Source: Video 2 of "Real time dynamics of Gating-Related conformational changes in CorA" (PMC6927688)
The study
The authors purify wild-type CorA, a five-subunit magnesium channel from the bacterium Thermotoga maritima, put it into artificial lipid membranes, and scan single channels in liquid with high-speed AFM at different magnesium concentrations.

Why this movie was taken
It is part of the basic description of the sample, before the magnesium-removal experiments. CorA was reconstituted in POPC/POPG (3:1) lipid at high protein density and adsorbed on mica; samples were prepared in saturating magnesium (10 mM). The view is of the intracellular side of the protein, seen from above. There is no fluorescent marker: colour shows height, from dark (low) to bright (high), over a full range of 5 nm. Four separate example movies are shown side by side, each with its own 20 nm scale bar; magnification differs between panels (full scan 80–120 nm, 160–200 pixels). Scan rate was 1–2 frames per second; no clock is printed, and the rate of each panel is not given.

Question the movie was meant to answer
What can be seen of the shape and arrangement of the molecules on this face, and what, if anything, changes from frame to frame?

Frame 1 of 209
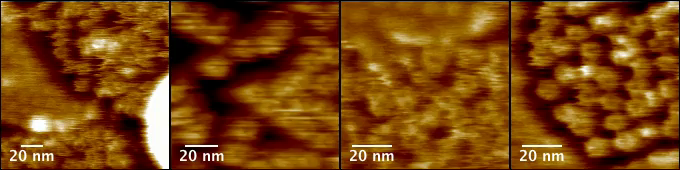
CorA is a homopentamer. From other structural work, each subunit contributes two membrane helices to a central pore and a large cytoplasmic domain, and the five domains form a funnel that projects well above the bilayer. Magnesium bound between neighbouring cytoplasmic domains holds the ring together and favours the closed state. When internal magnesium falls, the subunits loosen and ions can enter, so the channel senses the ion it carries; newer work argues that symmetric and asymmetric shapes coexist with or without bound magnesium (PMC8865849). This movie probes the baseline: how the channels look and pack on the intracellular side, and how far they move, in membranes prepared in saturating magnesium.

The channels are already crowded into patches. In the fourth example, individual cytoplasmic domains stand out as rounded protrusions roughly 10 nm across, about the size of one pentamer. They touch their neighbours without an obvious long-range lattice. A low trough bounds the patch, and the smooth area beyond it is nearly as high as the channels, too high to be bare bilayer at the same level as theirs. The third example is also dense, but its channels are less distinct. In the second, looser packing leaves deep gaps around a protrusion nearly 20 nm wide, too broad to assign confidently to one pentamer; its streaked edges could mean motion during the scan or unstable tip contact. Five separate subunits are not resolved, so this frame alone cannot establish symmetry or gating state.

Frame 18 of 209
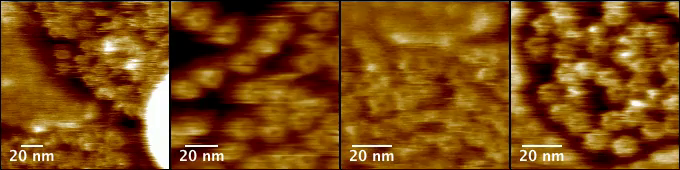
The CorA channels are mobile within the membrane, and how far they move depends on how tightly they are packed. In the loosely packed second example, neighbouring protrusions shift by several nanometres in different directions, which simple stage drift would not produce. By now several form a short oblique chain with clear gaps on either side. This suggests lateral diffusion with brief, non-specific contacts between cytoplasmic domains, though the tip may also nudge them.

These protrusions now recur at about 12–16 nm, so the broad one I doubted earlier was probably a single pentamer widened by the tip and by motion. In the fourth example, the patch edge largely holds while gaps inside it change place, and some channels show a faint central dip, consistent with the funnel mouth. Its apparent return to the starting arrangement midway looks like a replayed clip, not reversible motion. The first and third examples keep their overall packing. Nothing here reports gating.

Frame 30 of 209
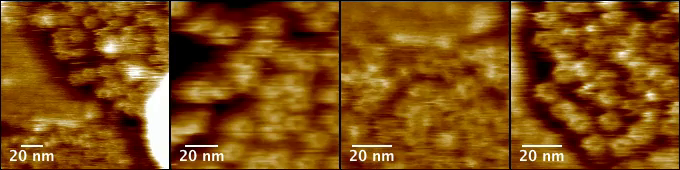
The CorA channels keep exchanging neighbours, and these contacts look weak enough to form and break within a few scans. In the loosely packed second example, the oblique chain breaks up: its members shift and become streaked, and by the end they are close to the crowd below, narrowing the gap that separated them. In the fourth, channels close the deep central gap while those at the rim line up along an edge that barely moves. Crowding therefore limits travel without locking the channels into a lattice. In the first, single channels at the patch border give way to a ring-like group nearly 30 nm wide, too large for one pentamer and probably several together.

Where channels hold still, the central dip is clearer, supporting the funnel-mouth reading. Blur elsewhere fits motion during scanning, not gating.

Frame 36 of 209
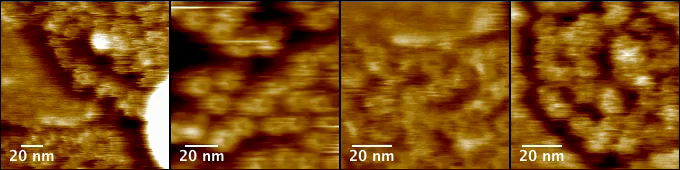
The CorA channels rearrange so far in a single scan step that I can no longer follow individual pentamers in the loosely packed second example. Each scan is held for six movie frames, so if the scans are consecutive this step took only about 0.5–1 s. There, channels now occupy the former central gap in loose, slanting rows, while a new gap separates them from the group above and another opens below. Free space is therefore redistributed, as expected for laterally mobile proteins with weak contacts, although tip forces could contribute. Several protrusions about 14 nm wide now show a shallow central dip, strengthening the funnel-mouth assignment.

In the first example, the ring-like group has gone and a gap lies behind a narrow row of channels at the patch edge, so that group was not a stable assembly. In the fourth, paired channels persist near the rim while the interior reopens beside a tall feature that has stood at the same place since the first frame. It is perhaps a cluster or adsorbed material that the channels move around. Subunits and gating remain unresolved.

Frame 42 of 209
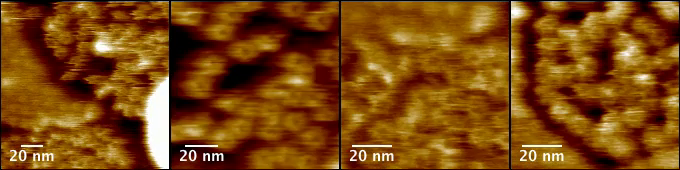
The CorA channels in the loosely packed second example have again redistributed free membrane, and a new gap about 25 nm long now opens where slanting rows stood. A curved line of separate pentamers borders it: two on one side, and another that has come clear of the streaked group above. Neighbours move apart in different directions, as expected from lateral diffusion with weak contacts, though tip pushing remains possible. Several channels now show a distinct central dip inside a closed rim, so the funnel mouth is clearest when a pentamer stays put during its scan. They look wider along the scan lines than across them, probably from motion or tip tracking rather than shape.

In the fourth example, channels near the rim close up into a more continuous row while the rim holds. The tall feature looks narrower but keeps its place and its peak height, which fits a lasting cluster or adsorbed object better than a passing crowd of channels. In the first, the narrow edge row has broken up. Fivefold symmetry and gating remain unresolved.

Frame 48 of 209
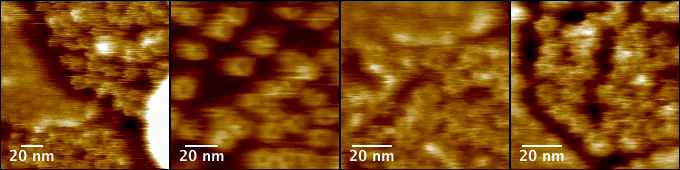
The CorA channels in the loosely packed second example have spread apart, and the pentamer now shows itself as the unit that moves. The touching pair beside the former gap is gone. Several compact protrusions now stand alone in low surroundings, about 11–15 nm across the scan lines and up to 19 nm along them, so fast motion or tip tracking still probably broadens them. That they can stand alone supports weak, non-specific contacts, although I cannot match each channel to its earlier position. One keeps an off-centre dip, more likely uneven tip contact or tilt than a missing subunit.

In the fourth example, small gaps merge into a long cleft between two groups of channels, while the pocket near the rim fills and the rim holds, so crowded channels also trade free space. In the third, a slanting groove becomes clearer and longer, so its packing is less static than I first suggested. In the first, channels fill the gap behind the edge. Gating remains unresolved.

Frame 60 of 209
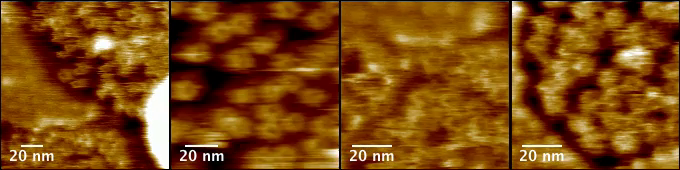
The CorA channels in the fourth example trade free space on both sides of the patch interior, so the long cleft noted earlier was a passing arrangement and not a boundary between stable groups. Channels first bridge it, leaving separate pockets, and one bulges into the trough along the rim. By the end, a curved gap has opened deeper inside, and rounded channels roughly 12 nm wide stand apart near the lower rim. The rim itself holds. This fits a crowded, fluid layer in which one channel's move opens room for another, with the tip possibly helping.

In the loosely packed second example, channels close in on the central gap, and three now sit side by side below it. Scan streaks there warn of disturbed tip contact. In the first, ring-like single channels with a central dip become visible at the patch edge. The third example's groove fades, but the image also loses sharpness there. Gating remains unresolved.

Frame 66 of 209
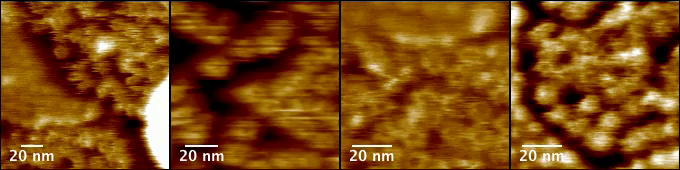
The CorA channels in the fourth example now part along new lines, leaving the patch more island-like. A trough curves along its upper side, and another separates a row of channels at the lower right, while the lower-left rim barely moves. The curved interior gap from my last note is replaced by compact pockets. The deepest is about 9 nm across, close to one pentamer's footprint, so it is probably a vacancy between channels, not a pore mouth. The tall feature stays within a few nanometres of its place and keeps its height while the channels around it rearrange, so it is probably one persistent object.

The loosely packed second example has not evolved to a new state: its channels, gaps and even scan streaks are those of the first frame, so this clip has restarted. The apparent jump, with the row below the gap vanishing and a long oblique gap opening, is therefore not channel motion. In the third, a deep pocket fills but the groove persists, so its earlier fading was probably lost sharpness. Gating remains unresolved.

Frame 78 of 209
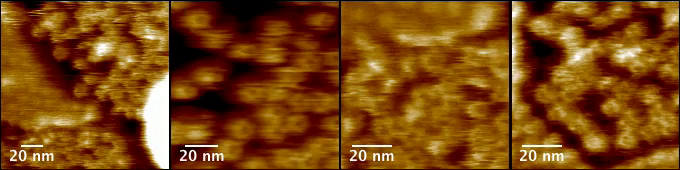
The CorA channels in the fourth example now rearrange at the patch edge as well as inside it. The one-pentamer vacancy stays put through the first part of the interval, while a smaller pocket above it narrows. By the end, channels on the upper-left flank have pulled back or left, widening the trough there from about 8 to 15 nm, roughly one pentamer's width. Both pockets are gone, and an elongated gap lies deeper inside. The lower-left rim still holds, so my earlier picture of a steady rim applies only to that stretch. Space is probably passed along channel by channel, with possible tip help.

The loosely packed second example replays its opening scans. They show the streaked crowd resolving into closely packed rings with central dips, then channels bridging the oblique gap and breaking it into pockets. Rings seen both alone and in contact support the funnel-mouth assignment, but this is not a new rearrangement. In the first, single channels become distinct along the edge, then a pocket opens between them. Gating remains unresolved.

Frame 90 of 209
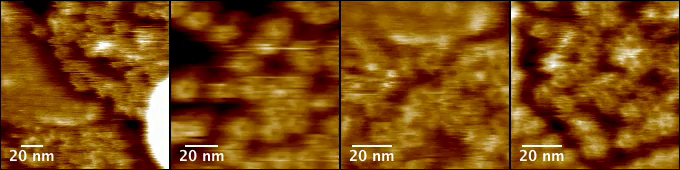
The CorA channels in the fourth example refill the patch flank while keeping free space inside. The widened upper-left trough narrows again, so that retreat was temporary, and material on the same flank rises to rank among the highest points of the patch. The elongated interior gap does not close: it shifts a few nanometres toward the lower rim and remains as an oblique cleft roughly 24 nm long. A vacancy larger than one pentamer can therefore last over several scans, probably because channels on all sides are jammed against one another.

In the first example, the indented patch edge straightens, then a narrow row parts from the channels behind it, much like the earlier edge row. This recurrence suggests that border channels also exchange space. The loosely packed second example is still replaying: its oblique chain of three channels and the streaked crowding that follows are the scans of frames 18 and 24, so they do not show a second round of contact and separation. Gating remains unresolved.

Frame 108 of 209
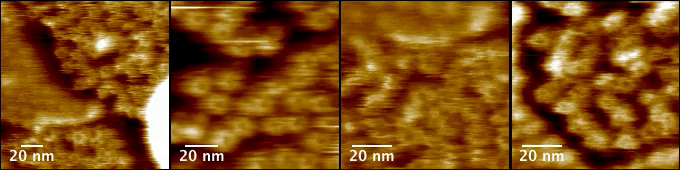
The CorA channels in the loosely packed second example show one arrangement not seen before: channels crowding into the central gap merge into a bent, streaked band. This scan fits between two states of the first pass, after the oblique chain loosens and before channels bridge the groups above and below. The later bridge, and the oblique gap with loose rows below it, are repeats of earlier scans. With this step included, the move into the gap looks more gradual than before, as expected if channels diffuse in one after another; streaks leave tip pushing possible.

In the fourth example, the trough along the left and lower flanks becomes more continuous, and curved gaps separate short arcs of touching channels inside. High material persists on the left flank. Contrast rises across the whole panel at the end, so some of this clarity is probably better tip tracking. The first example's edge row no longer stands apart. Gating remains unresolved.

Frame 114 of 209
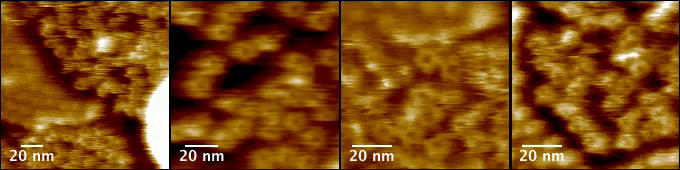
One CorA channel in the third example now shows its intracellular face unusually clearly: a ring about 12 nm across with a central dip, just below the high smooth area, with fainter rings deeper in the patch. A ring can be found at this site, within a few nanometres, in the earlier scans too. The channel has therefore probably stayed put, held by dense packing or by the smooth border, and has become clearer rather than arrived. Channels show the same funnel-mouth face even where packing is dense. The rim looks uneven, but I cannot count five subunits.

In the fourth, the arcs break up: the right-hand curved gap largely fills, while new pockets open in the upper interior and the tall material on the left flank drops. The lower-left trough holds. The loosely packed second example repeats frame 42, with separate pentamers around a gap roughly 30 nm long, so this step adds no independent evidence of diffusion. Gating remains unresolved.

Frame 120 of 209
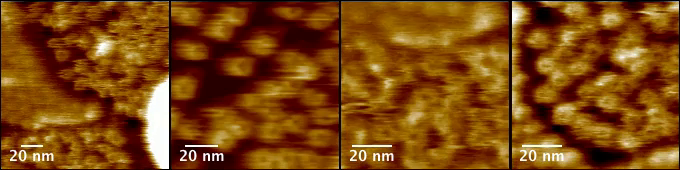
The CorA channels in the fourth example loosen along the patch border. Channels on the left flank resolve into rounded units, some with a central dip. The lower-left trough narrows and becomes scalloped, so even the stretch I called steady yields locally. The interior gap is replaced by a sideways cleft about 20 nm long. A border channel has fewer neighbours to hold it, so small displacements there are expected even when the outline of the patch survives.

In the third, the clear ring fades, but its outline remains within a few nanometres of the same place and only its dip looks shallower. The channel has probably not left; motion during the scan or poorer tip tracking would explain the change. A pit about 8 nm wide opens lower down, probably a vacancy between channels. The loosely packed second example repeats the scan of frame 48, in which single pentamers stand apart over an even floor, so their separation is not a new event. Gating remains unresolved.

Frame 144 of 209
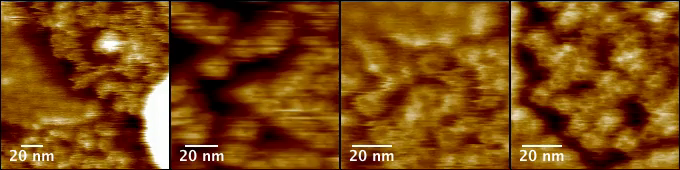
Four CorA pentamers in the loosely packed second example hold a recognisable arrangement, and the last scan of the sequence, not shown before, extends it. In that step the four move only about 0–3 nm while the crowd below them changes and becomes streaked, so neighbouring channels can differ greatly in how far they go between scans. Free diffusion gives unequal steps by chance, and a brief hold by mica or neighbours is also possible. The abrupt loss of this arrangement at the end is the clip restarting at its first frame, not channels slipping. The two scans before the new one are repeats.

In the fourth example, tall material returns to the left flank and then drops again. The sideways cleft gives way to other interior gaps and finally to a compact pocket little larger than one pentamer, and the lower-left trough becomes continuous again. In the third, the pit fills and the slanting groove returns. The first example's patch edge largely holds. Gating remains unresolved.

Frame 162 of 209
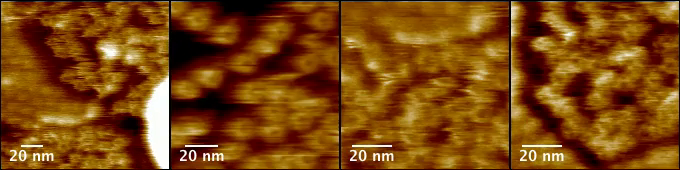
One CorA pentamer in the loosely packed second example can plausibly be followed as it changes partners, although the scans themselves repeat the opening of the movie. It stays within about 1 nm, shifts roughly 7 nm toward a channel at the left, then barely moves again and ends touching that channel. Its upper neighbour does not shift with it, so the whole field is not drifting. Diffusion followed by weak contact fits, with tip pushing still possible. Nearby streaked channels resolve into an oblique chain spaced about 12–17 nm, and rings in the lower crowd become clear before part of it streaks again. Because this is a replay, it counts as one observation with the first pass.

In the fourth example, the compact pocket closes and others open deeper inside, leaving a band of channels along the persistent lower-left trough. In the third, several rings briefly sharpen below the smooth area. In the first, a curved gap cuts behind the patch edge. Gating remains unresolved.

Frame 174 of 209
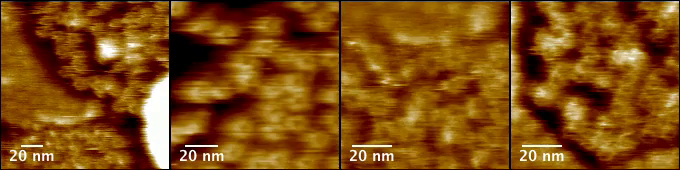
The CorA channels in the fourth example open and reshape free space just behind the border. A deep pocket opens behind the band of channels, then becomes an oblique cleft as the band breaks into rounded units. One bulges into the left-hand trough and interrupts it, so this border also yields again. Interior gaps and the border thus change together, as expected when crowded channels can move only into space that neighbours have just left.

The loosely packed second example repeats frames 18 to 30, without the intermediate scan seen in the second pass. Within it, the contact described in my last note proves short-lived: the left-hand member stays as a clear ring, while its partner leaves or joins a streaked row toward the crowd, and the oblique chain then merges with that crowd. The pair at the upper left holds within a few nanometres, so whole-field drift does not explain this. In the third, rings sharpen and blur again. In the first, channels close the curved gap. Gating remains unresolved.

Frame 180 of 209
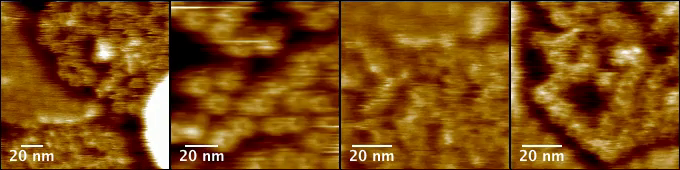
The CorA channels in the fourth example pool free membrane inside the patch: the oblique cleft widens into a compact gap nearly 20 nm across, room for more than one pentamer, while the bordering channels close into a continuous band. This vacancy probably grew by gathering space from smaller gaps. The tall feature nearby keeps its place, so the change does not come from the whole patch shifting.

The loosely packed second example repeats the scan of frame 36, so its rearrangement is not a new event. There, rounded channels occupy the left of the lower crowd in loose rows, mostly about 13–17 nm from their nearest neighbours, so many still touch. Several keep a shallow central dip, the probable funnel mouth. A slanting gap cuts them off from the upper group, and another lies beneath. Bright scan streaks in the upper group leave tip pushing possible. Subunits and gating remain unresolved.

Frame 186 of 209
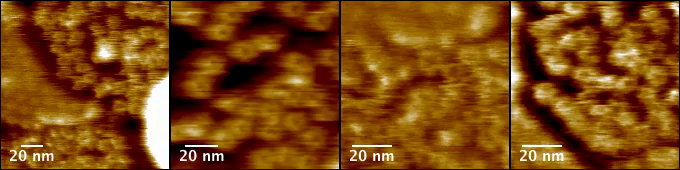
The CorA channels in the fourth example fill most of the large vacancy in one step, and a narrow cleft opens from the left trough into the interior. The lower-right trough also fades. The gap therefore did not hold a fixed pool of lipid; channels spread back into it from the surrounding band. The left and lower-left border is much the same, and the tall feature is still near its place, so the field has not simply moved. So broad a change could still include a break in the clip, and higher contrast sharpens it.

The loosely packed second example repeats frame 42: two touching pentamers about 13–14 nm apart border an oblique gap about 30 nm long, and a ring with a central dip joins a neighbour along its top. This arrangement has now been shown three times and counts once. In the third, the vertical pit fills while a groove lengthens. Gating remains unresolved.

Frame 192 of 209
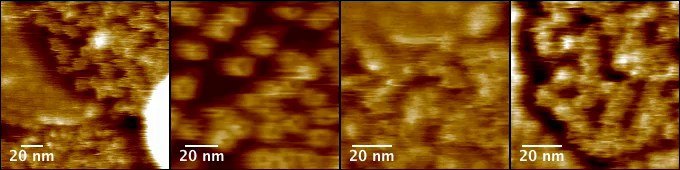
The CorA channels in the fourth example redistribute space through the whole interior. The cleft from the left trough closes, while a pocket about one pentamer wide and upright clefts open inside, leaving strips of touching channels between them. The trough around the left and lower border remains, so the patch keeps its outline while its inside reorganises.

In the first, channels at the patch edge leave a more ragged border, as expected where single channels can move out toward the trough. In the third, the groove persists.

The loosely packed second example shows the scan of frames 48 and 120 again: four single channels over an even floor, roughly 10–15 nm across the scan lines and up to 20 nm along them, with nearest neighbours about 19–24 nm apart. Even the scan streaks match, so the separation of the touching pair is a replay. Within one pass, these jumps still fit mobile channels with weak contacts, or tip pushing. Gating remains unresolved.

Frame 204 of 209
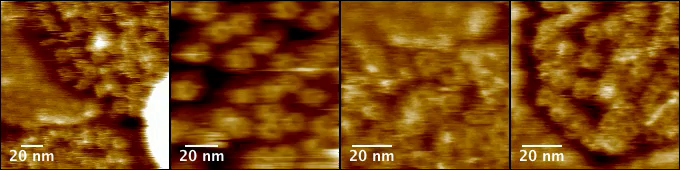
The CorA channels in the fourth example trade the deep clefts of the last note for a more even packing. The jump comes early, with both upright clefts and the one-pentamer pocket lost or reshaped, and contrast falls at the same time, so a break in the clip could exaggerate it. After that, one channel stays within a few nanometres beside a persistent gap and sharpens into a ring about 10 nm across with a faint central dip. Such a channel is probably held by its neighbours long enough to be scanned cleanly. The trough around the patch persists, although its width varies.

The loosely packed second example repeats frames 48 to 60 and so adds no independent evidence. In it, two separate pentamers draw about 2–3 nm closer; the left-hand one makes most of the move while the other nearly holds its place, so drift does not explain it. The lower crowd resolves into rounded units. A ring clears below the smooth area in the third example, at the site where one has been found since early in the movie. Gating remains unresolved.

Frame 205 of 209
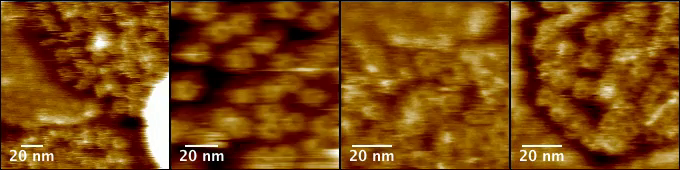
The CorA channels show no change in any of the four examples. The pentamers in the loosely packed second example, the channels around the gap in the fourth and the ragged patch edge in the first all keep the same positions and outlines. Even the fine scan streaks, which should differ between two independent scans, are the same, so this is almost certainly the same recorded scan shown twice. The match therefore cannot show that the channels paused or that their contacts became stable, and it says nothing new about diffusion, tip pushing or gating.

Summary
CorA is a five-subunit channel whose large cytoplasmic domains form a funnel above the membrane. From other work, magnesium bound between those domains favours the closed state. Here, in membranes prepared in saturating magnesium, the channels form a crowded but fluid layer whose mobility differs from place to place. Individual pentamers are visible from frame 1 in the fourth example. In the loosely packed second example, channels line up in an oblique chain (frame 18), merge with the crowd (frame 30), form loose rows (frame 36) and stand apart (frame 48), moving up to about 7 nm between scans where one can be followed. In the fourth, a long cleft (frame 48), curved gaps (frame 108) and a large vacancy (frame 180) come and go inside a patch whose border changes less. In the third, one ring stays within a few nanometres of one site through most or all of the movie. Each scan is held for six frames, so there are 35 scan steps, about 0.5–1 s apart if they are consecutive. The second panel restarts at frames 66 and 144 and holds only 13 different scans; after frame 66 only those at 96 and 138 are new. Lateral diffusion is the likeliest cause of the motion, with tip pushing possible.

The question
The movie answers this partly. CorA's intracellular face appears as a rounded protrusion about 10–15 nm across, often ring-like with a central dip that is probably the funnel mouth; this is clearest in the second example near frames 6, 42 and 48, the third near frame 114 and the fourth near frame 204. The channels cluster and touch at about 12–16 nm spacing, without a lasting lattice (frames 1, 36). What changes from frame to frame is mainly position, neighbours and gaps, most in the second example and in the interior of the fourth. Rings also blur and sharpen, but motion and tip tracking explain that as well as shape change would. Five subunits, fivefold symmetry and gating are not resolved.

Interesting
1. Channels touch and part without crystallising (second example, frames 18–48), suggesting weak, non-specific attraction or simple crowding. Mobility is fairly certain, attraction is not, and the loop means this rests on a single short clip. Track channels at known scan rates and several tip forces, and compare neighbour distances with a hard-disc model at different densities. Lipid composition should be varied too, since it changes the mobility and clustering of other membrane proteins (PMC12412613).

2. Inside the fourth patch, gaps as small as one pentamer appear, merge and close (frames 48–174), so crowded channels may move by passing vacancies along. Yet a gap keeps recurring beside a tall object that holds its place for nearly the whole movie, so fixed obstacles may also shape where space collects. I am moderately sure of the gap changes, but not of the mechanism, because clip breaks may exaggerate jumps. Faster continuous scanning or line scanning across a gap would test it.

3. Smooth areas beside the patches in the first, third and fourth examples lie nearly as high as the channels, with a lower trough between them in the first and fourth. Bare bilayer at the channels' own level should lie lower. In the companion overview movie of the same preparation, crowded intracellular-face patches adjoin crystalline CorA sheets showing the periplasmic face, so such a sheet is a good candidate; a second lipid layer is another. This movie does not resolve a lattice there. Height profiles to bare mica, slower scans of the smooth area or antibody labelling of each face would help.

